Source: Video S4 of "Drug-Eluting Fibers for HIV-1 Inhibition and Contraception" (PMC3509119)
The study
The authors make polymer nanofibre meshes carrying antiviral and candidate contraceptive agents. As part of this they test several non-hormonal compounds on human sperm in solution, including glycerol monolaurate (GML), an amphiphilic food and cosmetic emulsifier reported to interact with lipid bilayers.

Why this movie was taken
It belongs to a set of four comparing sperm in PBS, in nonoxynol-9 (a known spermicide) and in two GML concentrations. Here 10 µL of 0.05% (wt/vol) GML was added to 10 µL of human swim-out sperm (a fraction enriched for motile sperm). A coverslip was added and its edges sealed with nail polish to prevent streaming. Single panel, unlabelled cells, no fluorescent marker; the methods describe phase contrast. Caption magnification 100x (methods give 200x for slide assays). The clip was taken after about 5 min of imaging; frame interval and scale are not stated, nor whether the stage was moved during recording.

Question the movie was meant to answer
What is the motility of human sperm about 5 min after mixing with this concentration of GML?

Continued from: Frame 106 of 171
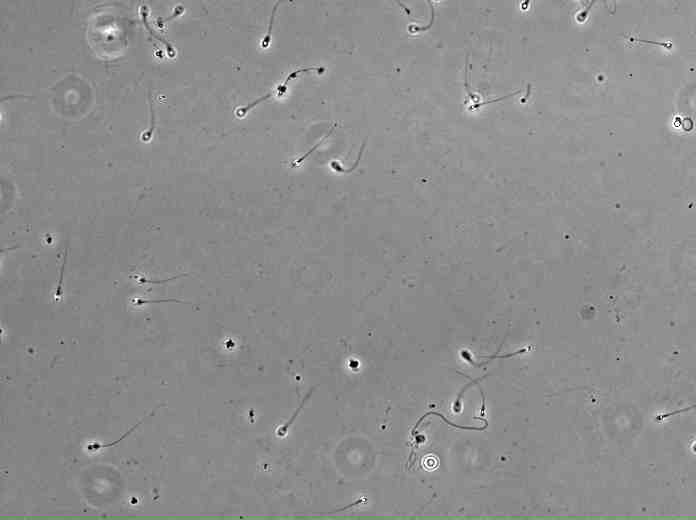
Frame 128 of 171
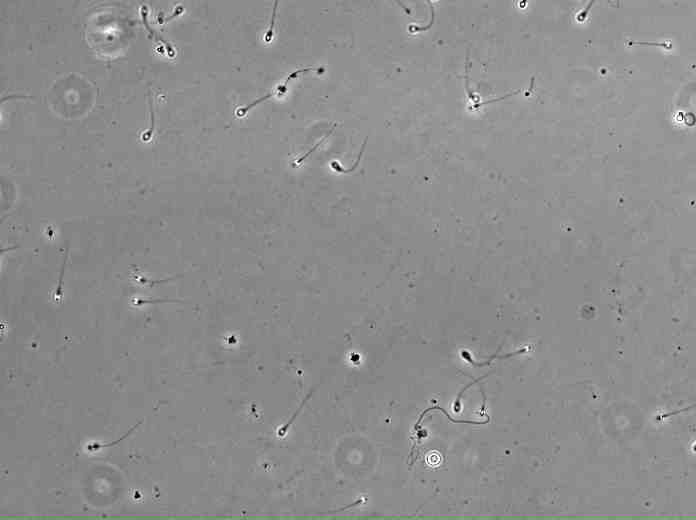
The sperm remain immotile, and the unanchored ones still move only with the fluid. The long-tailed sperm above the linked group and the short-tailed one beside the cluster each creep about a tenth of a cell length, matching nearby specks and the paired ringed bodies. The long tail's outer part has now passed beyond the field, but what remains in view shows no bend. Debris does the same without a motor, so these flagella add no detectable thrust.

The resting sperm near the paired ringed bodies goes on pivoting: its head stays put while its straight tail, overlapped by the dark particle, swings about five degrees more, against the direction of the drift. Live human sperm tethered by the head also turn about the tether, but with visible bending waves (PMC5680276). With no travelling bend or repeated stroke, this is probably passive turning or a release from the glass, though local drift does not explain its direction and a trace of residual flagellar activity is possible.

Other resting sperm, including the parallel and crossed pairs, hold position; some tail tips fade, probably through focus. The sinuous thread's looped end has reached one crossed sperm's head, which stays in place. The faint line beside the drifting speck has mostly faded, so its identity remains unknown. The cause of immotility is still untested here.

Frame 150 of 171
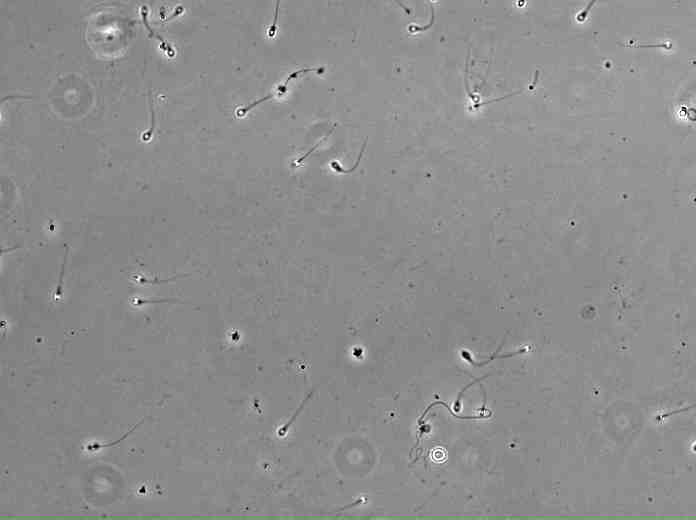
The sperm remain immotile. The free long-tailed sperm above the linked group and the short-tailed one beside the cluster again creep only a small fraction of a cell length, in the same direction as nearby specks and the paired ringed bodies, with no bend in the parts in view. Resting cells, including the parallel and crossed pairs, stay in place with the same tail arcs, so no axoneme shows a propagating bend.

The pivoting sperm is the exception to complete stillness. Its tail swings about seven degrees further in the same direction, past horizontal, while the dark particle moves off it along the general drift. The swing therefore does not depend on the particle staying there, and the tail is not being carried by it. One slow, one-way turn of a straight tail is not a flagellar beat, but its force is unidentified: passive turning, release from the glass or slight residual activity all remain possible.

The sinuous thread and its dark end body drift together, largely keeping their bends, and its looped end still lies over one crossed sperm's head, which does not move. A small loop at the thread's lower end looks clearer, probably through focus. Extra upright lines above the cluster more likely reflect tails or fibres at another depth than beating. No new breakage is evident, so any GML-induced membrane leak remains inferred.

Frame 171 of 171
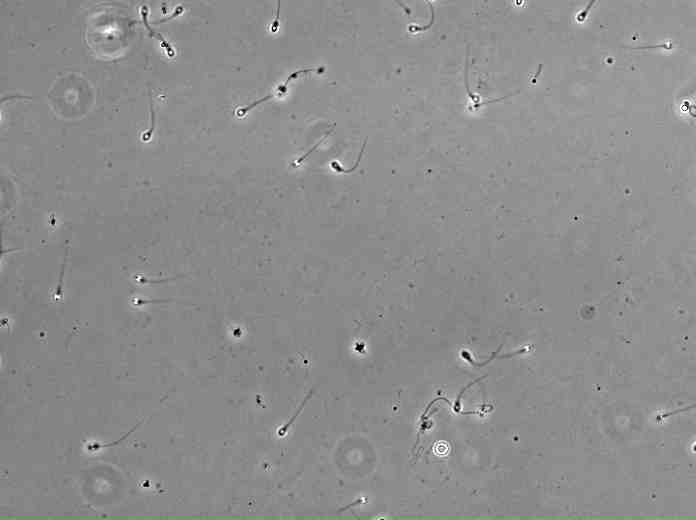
The sperm end the clip immotile. The two free ones, the long-tailed cell above the linked group and the short-tailed one beside the cluster, creep about a tenth of a cell length with the dark debris and paired ringed bodies, with no beat in the parts in view. Resting cells, including the parallel and crossed pairs, keep their places and arcs. The pivoting sperm's tail turns only two or three degrees more, so its one-way swing, nearly twenty degrees in all, is dying away without ever showing a bend or a return stroke.

The sinuous thread drifts the same way until its arch also overlaps the head of the second crossed sperm, which does not move, so this looks like projection, not capture. Most extra upright lines above the cluster have faded while one tail holds its line, again favouring focus over beating.

For this field, then, about 5 min in GML leaves no detectable progressive motility or flagellar beat, with heads and tails still joined in most cells. Many sperm in the companion PBS clip swim, which supports GML as the cause. GML probably disturbed the membrane enough to deprive dynein of ATP or suitable ions, but leakage, viability and reversibility were not measured.

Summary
A sperm swims when ATP-driven dynein slides its axonemal microtubules, sending bends along the flagellum; this needs a membrane that holds ATP and controls ions. About 5 min after mixing with GML, the sperm are still whole cells, most with heads joined to tails. During frames 1–15 the stage moves, so sperm and debris shift together. Even so, in frames 2–5 about thirty objects keep their spacing to within about a fifteenth of a cell length, which already argues against vigorous swimming. Frames 13–15 add tails that keep straight or shallow arcs.

From frame 15 the stage is at rest, and through 171 resting sperm stay in place with fixed tail shapes, while free cells creep about a tenth of a cell length per 20 frames, as debris and ringed bodies do. One head-fixed sperm is an exception: from about frame 100 its straight tail turns slowly one way by nearly twenty degrees, with no bend or return stroke. Between about frames 62 and 90 the focus shifts, revealing immotile cells at a second depth and showing that many ringed heads were defocused, not swollen. GML probably compromised the membrane and cut off axonemal drive, but neither leakage nor ATP was measured.

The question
About 5 min after mixing with 0.05% GML (about 0.025% final), these sperm show no detectable progressive motility or sustained flagellar beating. The movie answers this clearly for this field. The best evidence is frames 15–171: the parallel and crossed sperm keep their places and tail arcs, and the unattached long-tailed cell moves only as debris does. In the companion PBS clip many sperm swim a tenth to a fifth of a cell length per frame with changing tail shapes, although others there stay put, so the chamber alone does not stop them. This supports GML as the cause, for one field of each. Tiny twitches cannot be excluded, and one field gives no motile percentage for the sample. The movie cannot show when immotility began, or whether it is reversible or lethal.

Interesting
1. Sperm stop without visible head-tail breakage in most cells (frames 15–171). In T cells GML alters plasma-membrane lipid order and blocks calcium influx (PMC4960522); in sperm it may permeabilise membranes or drain ATP before structures fail. I am confident of the intact outline, unsure of the mechanism. Viability dye, ATP assay, washout, and demembranation with added ATP would separate leakage, energy loss and axonemal damage.

2. One resting sperm's tail pivots about its fixed head, against the drift, starting as a drifting particle reaches it and continuing after they separate (frames 100–171). The turn is clear, its cause is not: passive turning, release from the glass or slight residual activity. Live tethered human sperm turn with visible bending waves (PMC5680276), which this cell lacks. Faster imaging at higher magnification, beside heat-killed sperm, would decide.

3. A sinuous thread nearly twice the length of a whole sperm drifts with a dark end body, and thick dark rods lie beside bright ringed bodies (frames 1–171). They could be joined or coated tails, or GML fibres and droplets; similar dark rods and refractile aggregates occur in the companion clip with ten times more GML. Their identity is a guess. Tubulin, DNA and lipid stains, plus GML without sperm, would identify them.

